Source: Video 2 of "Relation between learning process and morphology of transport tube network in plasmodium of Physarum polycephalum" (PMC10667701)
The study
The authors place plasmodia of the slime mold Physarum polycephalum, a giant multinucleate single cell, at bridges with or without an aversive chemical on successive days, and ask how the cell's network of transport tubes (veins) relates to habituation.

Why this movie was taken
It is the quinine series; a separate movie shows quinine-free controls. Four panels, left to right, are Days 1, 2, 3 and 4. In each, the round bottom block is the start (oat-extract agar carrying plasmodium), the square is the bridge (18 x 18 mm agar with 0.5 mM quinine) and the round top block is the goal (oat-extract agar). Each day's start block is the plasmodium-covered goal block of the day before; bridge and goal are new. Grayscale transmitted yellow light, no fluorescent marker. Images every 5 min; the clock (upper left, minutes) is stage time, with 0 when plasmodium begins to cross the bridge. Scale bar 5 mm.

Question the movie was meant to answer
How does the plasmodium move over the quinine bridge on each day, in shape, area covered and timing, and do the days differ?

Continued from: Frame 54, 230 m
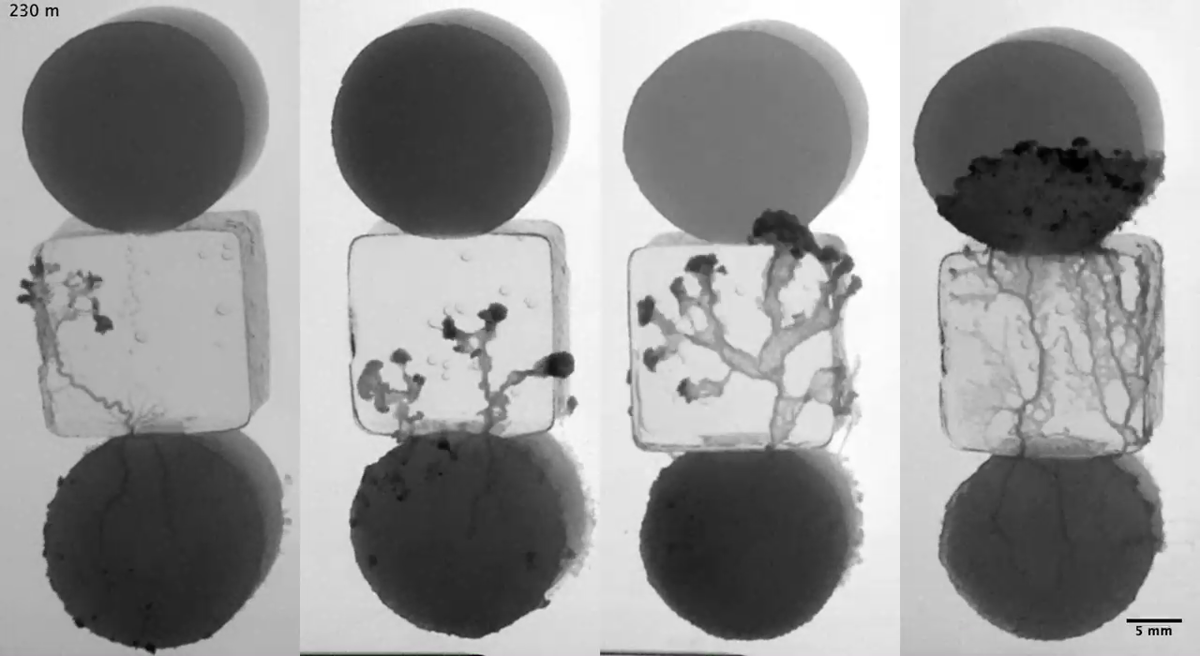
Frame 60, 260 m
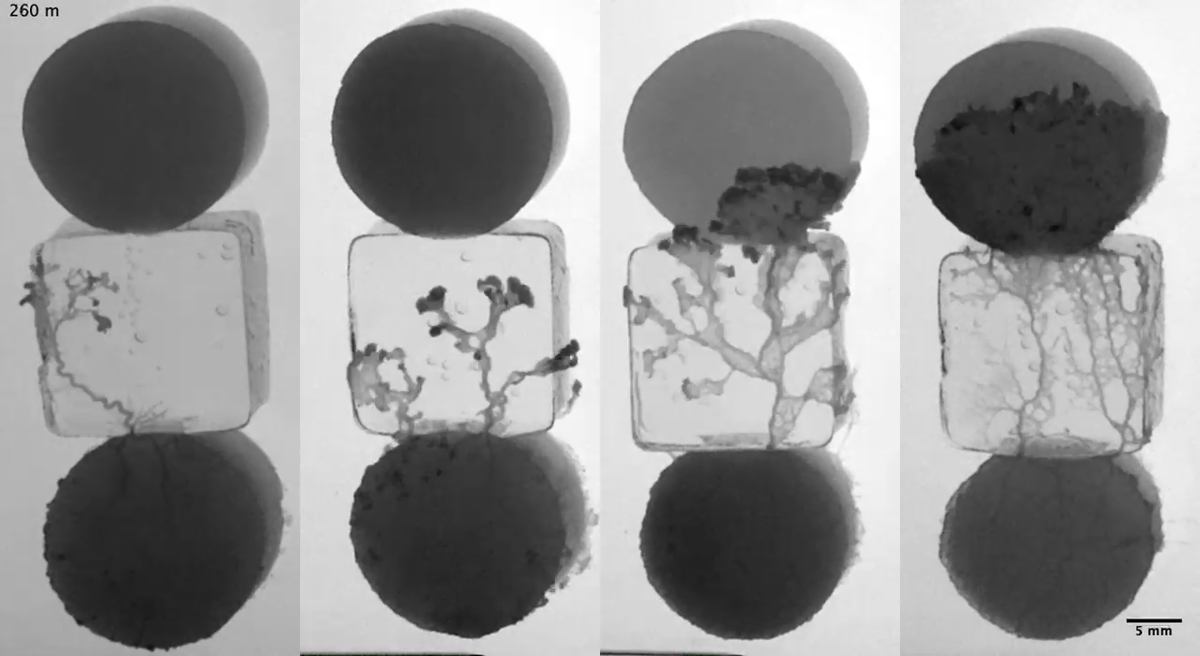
Day 3's cell now shifts its cytoplasm into the food. Its patch on the goal expands to about 13 mm wide and advances roughly 4 mm, starting as a thick cap and becoming a thinner sheet with a dark, lobed rim. Meanwhile several left-side and lower lobes on the bridge pale, as Day 4's abandoned lobes did, so the delayed draining of competitors is now visible. The exception is the upper-left branch, which gains about 2.5 mm and reaches the goal's margin. Its wide arms remain, but a narrow dark channel is already appearing along the stem and the middle arm that leads to the food, so a trunk begins to condense while rival branches drain, probably because flow is concentrating on the connected route.

Day 4's front gains about 5 mm while fine bridge veins thin further. Its start-block tubes also fade, perhaps because the source is emptying, and the trunk sharpens no further.

Day 2's central heads gain 2-3 mm and split into clusters. Its swollen side head collapses into thin fingers over the bridge edge, probably releasing some cytoplasm to the centre. Day 1's tips pale and stall despite an intact main vein, so a defined route does not guarantee advance. Day 2 is closing on it.

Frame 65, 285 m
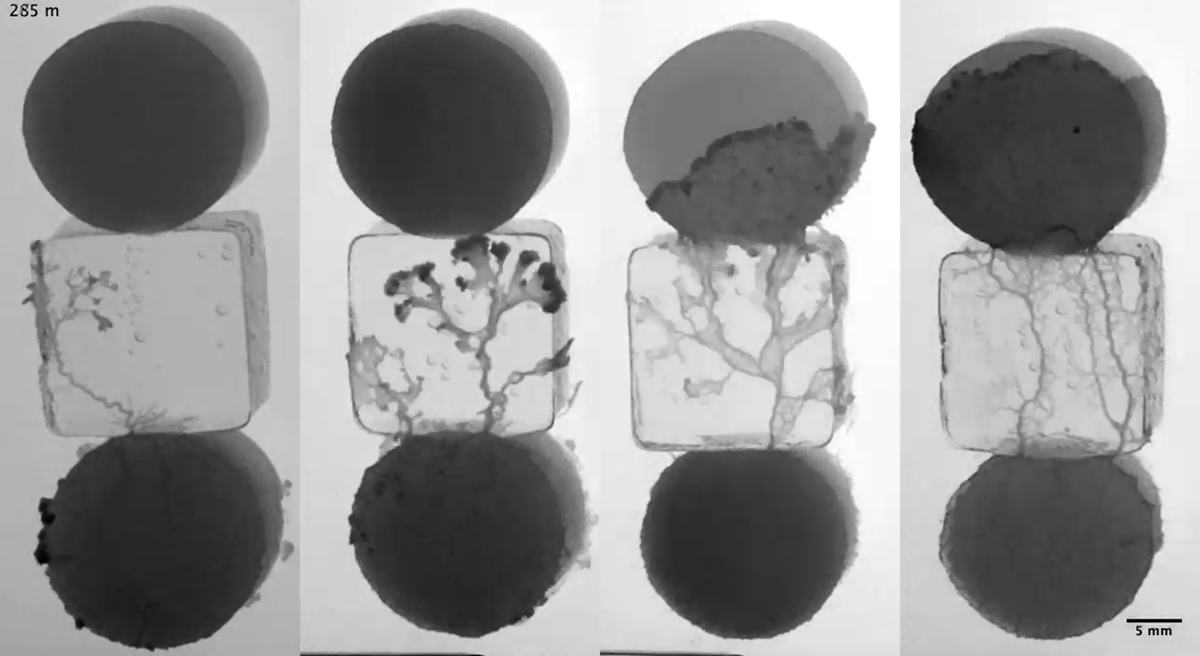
Day 2's cell finally concentrates its supply on productive tips and overtakes Day 1. Its central heads first fray and pale, then refill as four or five dark lobes on a shared stalk. The leading lobe gains nearly 4 mm, about 0.15 mm a minute and its fastest advance on quinine so far, to the goal's near rim, though contact is uncertain. Meanwhile its side finger and entrance cluster pale, consistent with their cytoplasm draining into this fan, but the rightmost lobe still swells toward the bridge edge.

Day 1's cell does the reverse: its inward tips thin while large dark lobes swell on the start block's side rim, with only a narrow tip creeping along the bridge edge. Its persistent vein probably carries less net forward flow.

Day 3's upper-left branch fuses with the main patch, which widens to about 20 mm and gains 4 mm. That branch's arm then pales, so fusion probably ends the competition. Day 4's front gains about 3 mm, nearly covering the goal; fine veins fade further, but several parallel trunks survive.

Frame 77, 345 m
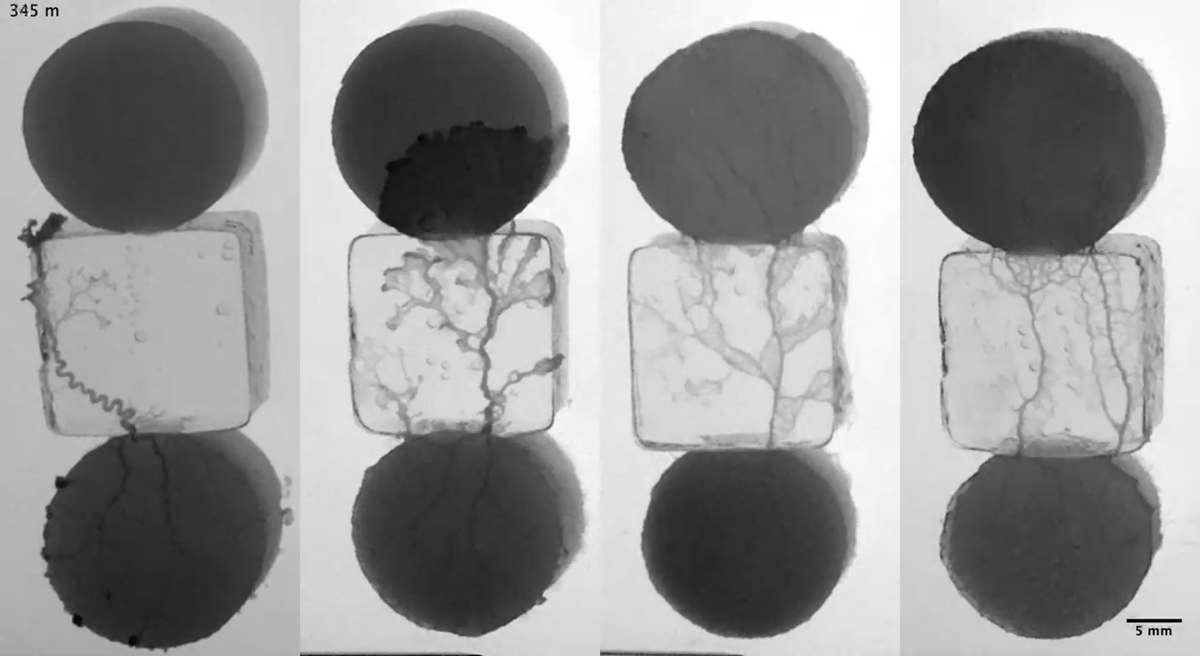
Day 2's cell is the third to reach food, at about 290 minutes. The leading head spreads into a patch about 17 mm wide reaching roughly 10 mm onto the goal, advancing about 0.17 mm a minute. That is over twice its average on the bridge but little faster than its last stretch on quinine, so the speeding up began before contact and food alone does not explain it. The other heads on the bridge pale as the main trunk thickens and start-block tubes sharpen in line with it. Day 3's channel does the same: by about 305 minutes one dark line runs from start block to goal while its other arms pale, so drainage and route reinforcement go together in both cells.

Day 1's cell reverses: start-block rim lobes shrink, start-block tubes darken, and the edge tip swells and rounds the bridge's top corner. Around 325-330 minutes this tip meets the goal's outline, but by 335 it has drawn back and stays just short, so if this was real contact it did not trigger colonisation. Its vein thickens and becomes strongly wavy, probably buckling as it lengthens between fixed ends.

Days 3 and 4 finish covering their goals, and tubes appear on Day 3's. Day 4's goal shows scattered clumps from about 290 minutes that have respread by 345; its trunks persist, with small vein loops clearer near the food. The order of colonisation so far is Days 4, 3, 2, which fits habituation better, though unequal starts still confound it.

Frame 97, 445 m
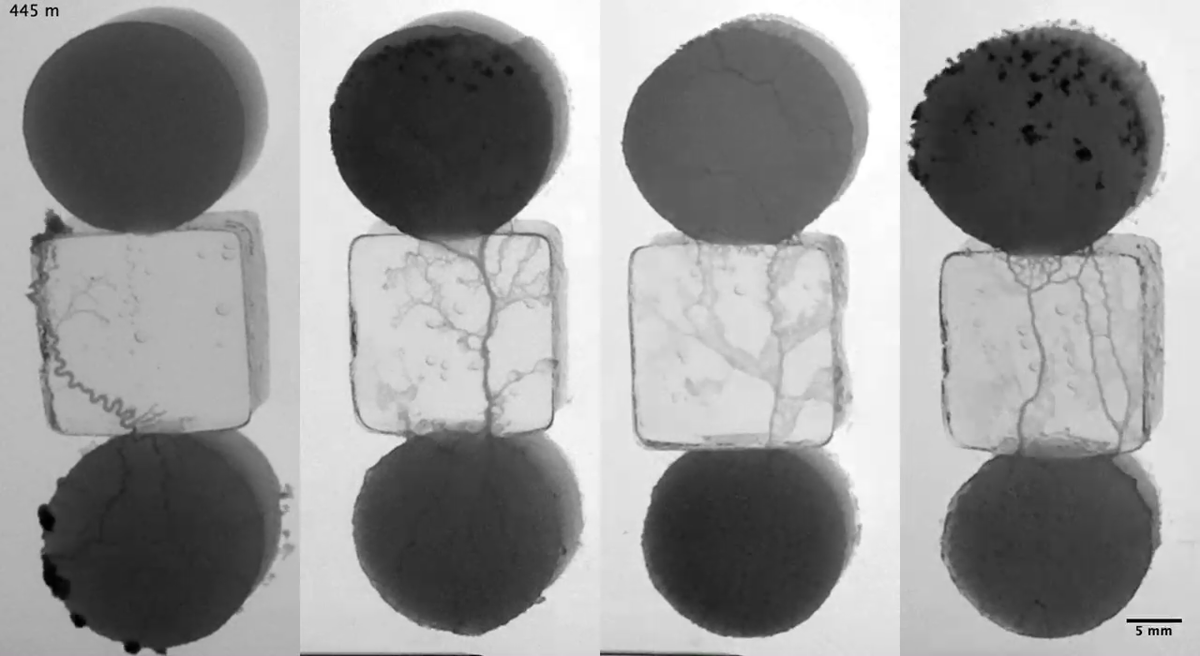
Day 2's cell now turns its branching bridge network into a transport line. Side branches thin and fade while one trunk stays thick, its wavy upper part straightening into a smooth tube reaching the goal, probably because flow concentrates there and idle branches are resorbed. Its front covers most of the remaining goal by about 430 minutes, more slowly than in the first burst after contact. Start-block tubes fade too, perhaps as the source empties.

Day 4's cell again gathers cytoplasm into dark lobes, appearing near the far rim by 395 minutes and then multiplying across the block. Day 3's goal was covered at about the same time yet stays almost free of clumps, so running out of fresh surface does not by itself cause clumping. Several trunks persist on Day 4's bridge. Day 3's broad arms pale to ghosts, probably thin residual film or slime, and its trunk dwindles to a faint thread, so a condensed route can empty again.

Day 1's corner tip swells and meets the goal's outline a second time at about 395-405 minutes, then shrinks and pales without colonising the food. Start-block rim lobes swell again from about 430 minutes, so supply alternates between sites despite an intact vein.

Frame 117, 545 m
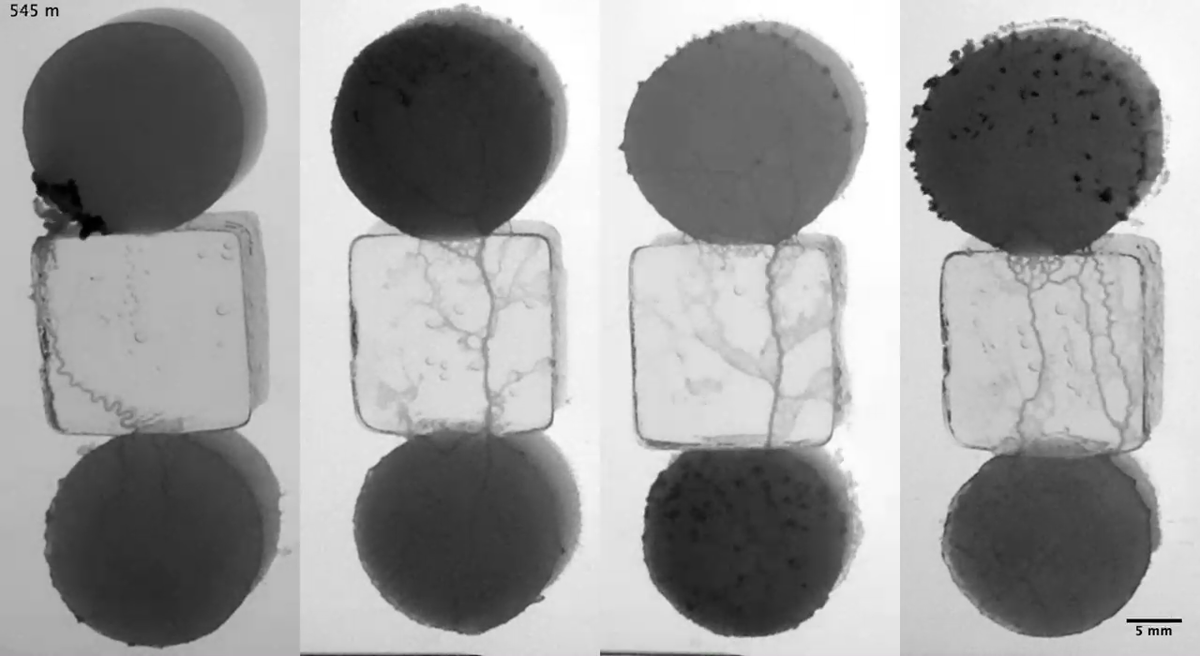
Day 1's cell finally colonises food, completing the order Days 4, 3, 2, 1. The start-block rim lobes shrink first while the corner tip swells, meets the goal's edge at about 485 minutes and this time stays, sliding under or against it. From about 505-520 minutes a dark, lobed mass emerges on the goal, and by 545 it spans about 8 mm along its rim. The stored cytoplasm has probably been streamed forward, yet the wavy vein thins and its inner side branches are resorbed, so vein thickness is a poor guide to delivery. The two earlier approaches were abandoned, so holding the food's edge may need enough cytoplasm behind the tip. The steady order fits habituation, but the unequal starts still confound it.

Day 3's cell refills its route: the trunk, nearly empty by 445 minutes, darkens again into a smooth line to the goal while the other arms fade. Clumps build across its start block at the same time, so cytoplasm is probably being regathered there or returned, and the trunk need not carry only forward flow.

Day 2's side branches fade further around its trunk. Day 4's goal clumps become smaller, and its right-hand tubes turn wavy without merging.

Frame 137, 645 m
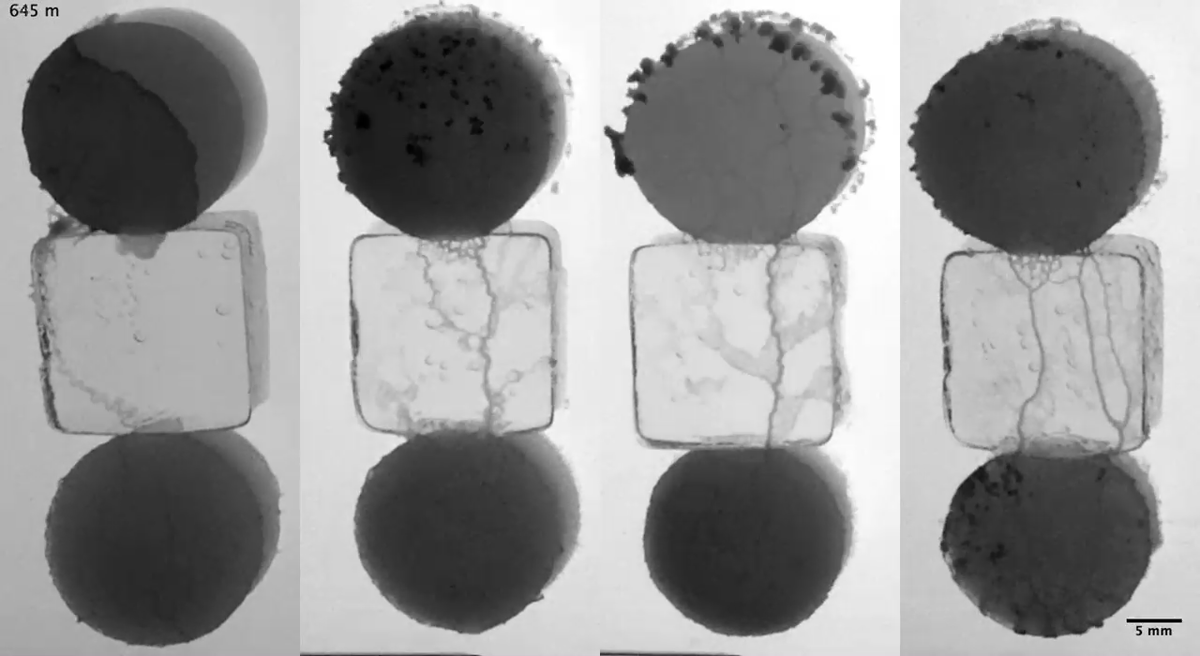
Once both food blocks are joined by tubes, cytoplasm probably shuttles between them. Day 3's start-block clumps vanish by about 610 minutes as lobes swell around its goal's rim and tubes sharpen there, consistent with forward transfer through its trunk. Day 4 does the opposite: goal clumps dwindle while lobes appear on its start block from about 610 minutes, and its wavy right-hand tubes straighten. My reading of Day 4's source as simply emptying now looks too one-way, though local thickening could also make clumps.

Day 1's cell spreads its thick goal mass into a thin, smooth-edged sheet with a dark leading rim, gaining about 10 mm. Its wavy vein fades to a remnant by about 595 minutes while the front keeps advancing, so stored cytoplasm or the bridge-edge route probably sustains it. A small lobe returns onto quinine but stops after about 2 mm.

Day 2's goal gathers clumps as its trunk thins and turns wavy and a left branch persists, so condensation into one tube remains incomplete.

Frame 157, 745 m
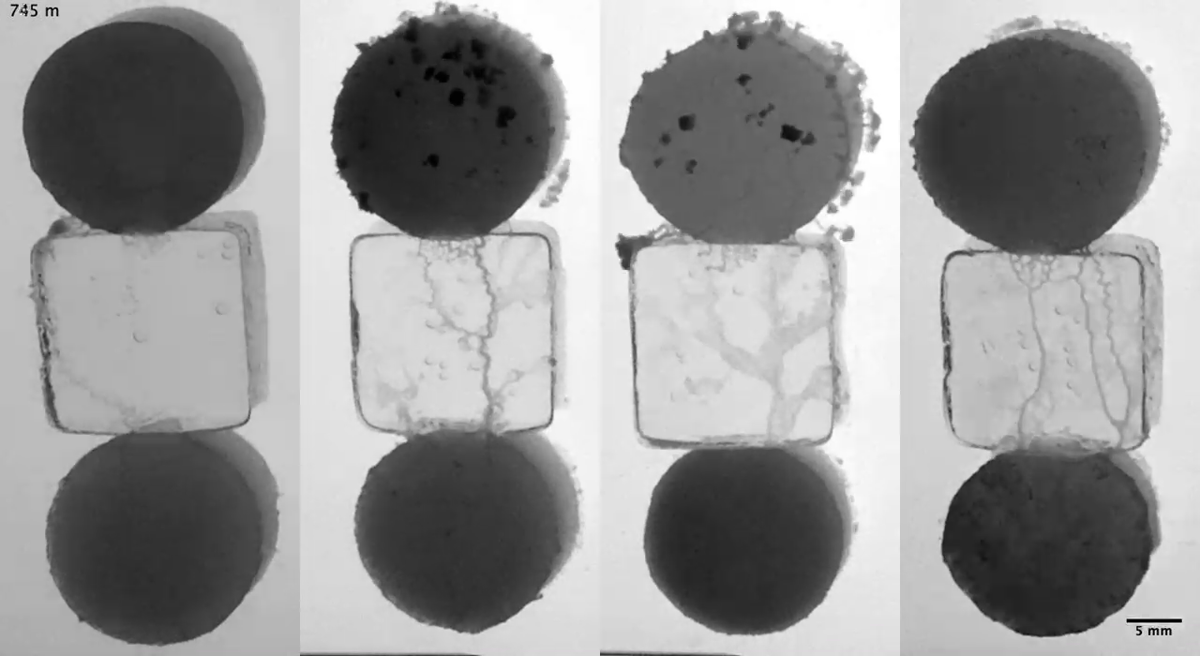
Day 3's cell appears to abandon its quinine crossing. Its single trunk, still continuous with a goal tube at about 660 minutes, thins to a faint thread by 695 and is gone by about 710, leaving a pale band like the older arms, probably slime or residual film. The trunk was therefore a temporary state, and its contents were probably withdrawn into the goal, although the start block is too dark to exclude cytoplasm remaining there. On the goal, rim lobes give way to clumps over the surface, and a new lobe creeps along the bridge's edge to its corner, trailing small tubes, perhaps foraging around the quinine.

Day 1's sheet finishes covering its goal by about 710 minutes, while its returning quinine lobe and vein remnant fade. Day 2 keeps its wavy trunk as its goal clumps become fewer and larger.

Day 4's clumps fade on both blocks while its trunks persist, so clumping probably reflects local thickening and spreading too; my shuttle reading was too simple.

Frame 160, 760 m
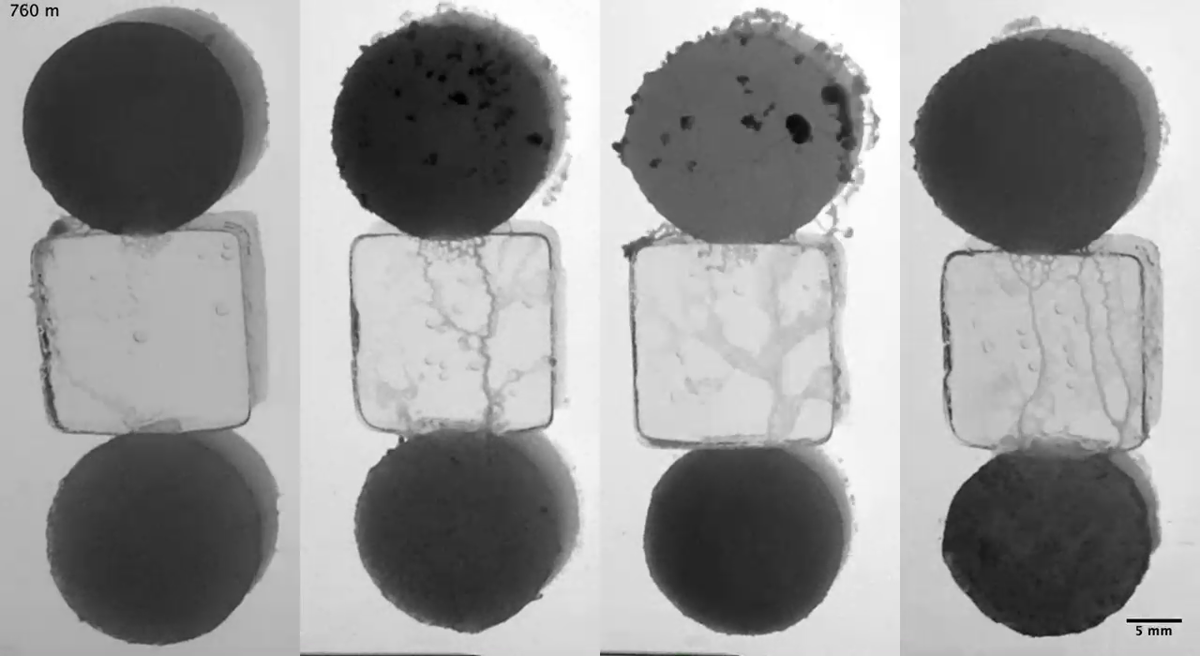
Day 3's cell is gathering cytoplasm at a few sites within its goal rather than across the bridge. The lobe at the bridge corner shrinks by 750 minutes and stays small. From about 755 minutes, one surface clump swells into a rounded mass about 2 mm across, while scattered lobes along the nearby rim merge into a thick band roughly 6 mm long. Several other clumps barely change, so this is selective filling, not a uniform thickening. The pale bridge arms show no refilling, which suggests the material comes from the goal's own thin sheet and tubes. The corner lobe, which I read as foraging, has so far been only a brief probe and may have supplied a little of this material.

Day 2's goal clumps go the other way, breaking into smaller, more numerous ones around an unchanged wavy trunk, so their earlier coarsening was reversible. Day 4 keeps its parallel trunks as its last faint goal clumps fade, and Day 1 is essentially unchanged. Clumping therefore varies independently of whether a bridge connection survives.

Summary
Each plasmodium divides a limited supply of cytoplasm among competing lobes, probably by contraction-driven streaming. It thickens heads at the margin, keeps some flow paths as tubes and drains others. By 35 minutes all four cells had entered the quinine bridge. Day 1's early thin sheet was pruned to one vein feeding a mass at the bridge edge, while the other cells advanced as thick, branching heads. Food was reached at about 160 minutes on Day 4, 220 on Day 3 and 290 on Day 2. Day 1's tip met the food block's outline at about 330 and 400 but drew back, held it from about 485 and colonised it from about 505-520. Fronts then spread over the goals while unproductive branches paled. Networks diverged afterwards: Day 2 kept a main trunk and a left branch, and Day 4 several parallel trunks. Day 3 condensed one trunk by about 305, nearly emptied it by 445, refilled it by 545 and lost it by about 710. Day 1's vein was nearly gone by 595. Late clumps on the blocks came and went, probably through local gathering and respreading of cytoplasm.

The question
Partly. The movie clearly shows that these four crossings differ. Time to colonise food falls from Day 1 to Day 4, and at 110 minutes Day 4 occupies most of the bridge's width on two fronts, Day 3 a few broad heads, Day 2 two small heads, and Day 1 a thin sheet withdrawing to the edge. At 230 minutes Day 4 is colonising food, Day 3 has just arrived, and Days 1 and 2 are still crossing; at 445 Day 1 is still short. Progress was not always in day order: Day 2 trailed Day 1 until about 285. In the study's separate quinine-free movie, the cells advance as broad fans and reach food at about 95-125 minutes with no trend across days, so general speeding up over days is a less likely explanation. Crossing times of quinine bridges are known to shorten with repetition [PMC13481565]. The order here fits habituation but cannot establish it, with one cell per day and unequal starting distributions (-35 minutes).

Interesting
1. Side branches drain after a tip meets food, quickly on Day 2 and later on Day 3. Food may redirect flow, though some branches on Day 4 paled before contact, Day 2 sped up before contact, and Day 1 drew back twice from the food's outline. I am moderately sure of the association, less of the cause, and these views cannot prove that Day 1's early approaches touched food. Test: offer food to one chosen tip and track particle flow in its rivals, with plain agar as control.

2. Veins turn wavy, then straighten or vanish; Day 1's is strongly wavy at 445 minutes. Lengthening between anchored ends could buckle them. The shape is certain, the mechanism a guess. Test: measure vein length and pressure, and release an attachment by microsurgery.

3. Day 3's broad arms leave pale bands that persist to 760 minutes after its trunk disappears. They may be slime, which Physarum generally avoids [PMC10770251], and so might influence later routes. I am fairly sure they persist but unsure what they are. Test: stain for nuclei and slime polysaccharide, then offer fresh plasmodia marked and clean agar.

